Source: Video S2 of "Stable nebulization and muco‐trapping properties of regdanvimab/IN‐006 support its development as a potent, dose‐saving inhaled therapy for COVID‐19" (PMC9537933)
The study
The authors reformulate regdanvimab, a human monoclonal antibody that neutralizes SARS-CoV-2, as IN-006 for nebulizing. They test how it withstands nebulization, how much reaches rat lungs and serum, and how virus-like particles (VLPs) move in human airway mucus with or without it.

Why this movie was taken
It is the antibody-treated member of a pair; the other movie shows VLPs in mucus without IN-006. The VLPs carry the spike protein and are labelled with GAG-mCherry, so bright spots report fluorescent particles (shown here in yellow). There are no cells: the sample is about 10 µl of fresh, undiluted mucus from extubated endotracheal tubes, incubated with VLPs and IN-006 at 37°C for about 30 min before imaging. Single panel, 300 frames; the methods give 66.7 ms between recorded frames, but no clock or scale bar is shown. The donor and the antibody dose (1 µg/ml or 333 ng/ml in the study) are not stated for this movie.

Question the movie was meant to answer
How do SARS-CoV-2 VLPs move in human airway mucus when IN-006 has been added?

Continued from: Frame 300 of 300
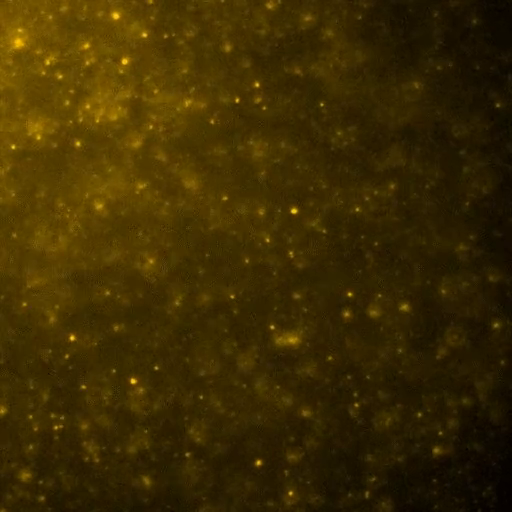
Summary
Spike-bearing VLPs must diffuse through the pores of the mucin gel, so sticking to mucins or being caged in pores immobilizes them. IN-006 binds spike, and with other viruses many weak Fc–mucin contacts on one virion can together trap it. Here, after about 30 minutes with antibody, the mucus holds nearly all the trackable VLPs from the first frame to the last (0–19.9 s), while a free 100 nm particle would wander roughly 20 µm. The bright GAG-mCherry points, the blurred row and the elongated patch keep their arrangement.

The held VLPs and patches shift slowly together, away from the brighter side, by about 0.7 of a spot's width in 20 s. The pace is steady and nearly the same across the field, so this is slow gel creep or stage drift. Set apart from this, a small minority, about 1–2% of the tracked particle-time, wanders through the gel, comes in and out of view and passes neighbours that do not move. The movie shows established confinement, not its onset.

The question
With IN-006 added, most VLPs that can be followed barely move relative to one another over 20 s, while a few faint ones diffuse (frames 40–53, 204–224 and 266–289). Once the shared shift is removed, the typical displacement of a held VLP grows very little between 1 and 13 s, as expected of tethering or caging.

In the paired movie without IN-006, VLPs are visibly mobile: they change position from frame to frame and pass through focus. Among particles followed for over a second, the typical squared displacement in 1 s is nearly a hundredfold larger there, and about 60% of tracked particle-time belongs to clearly mobile VLPs, against about 2% here. This fits antibody trapping, and it makes tight pores or direct adhesion alone less likely if the two mucus samples are comparable. Donor and dose are not stated, however, and the untreated field has far fewer visible particles and more noise, so one pair of fields cannot settle cause. The same group found that trapping of another respiratory virus in airway mucus depends on the antibody's Fc glycan (PMC10966576). Matched mucus with an Fc-altered antibody would test that for IN-006. There is no scale bar; if the 0.156 µm camera pixel of that study applies, the shared shift is only about 0.4 µm.

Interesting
1. A few faint VLPs roam while bright neighbours stay put. One below the elongated patch moves two spot widths in under a second, turns back and fades (frames 40–75). Another appears in the same region near frame 257 and travels more than two widths by frame 289. In 1 s these particles move roughly as far as typical VLPs followed in the untreated movie. They may carry too few antibodies, or lack spike. Confidence is high for the motion, low for the cause. Antibody dose series, with spike and antibody labelled on each VLP, would test this.

2. The roaming VLP late in the movie pauses between advances. Brief mucin contacts or narrow passages between pores would give this, but so would chance in ordinary diffusion. Confidence is low. Longer tracks at higher frame rate, with and without Fc function, would tell them apart.

3. Several faint VLPs low in the field keep their close grouping from frame 1 to frame 300. They may share a strand or be linked by antibody, though chance proximity is possible. Confidence is high for persistence, low for linkage. Labelled mucin, plus Fab fragments that cannot crosslink particles, would help.

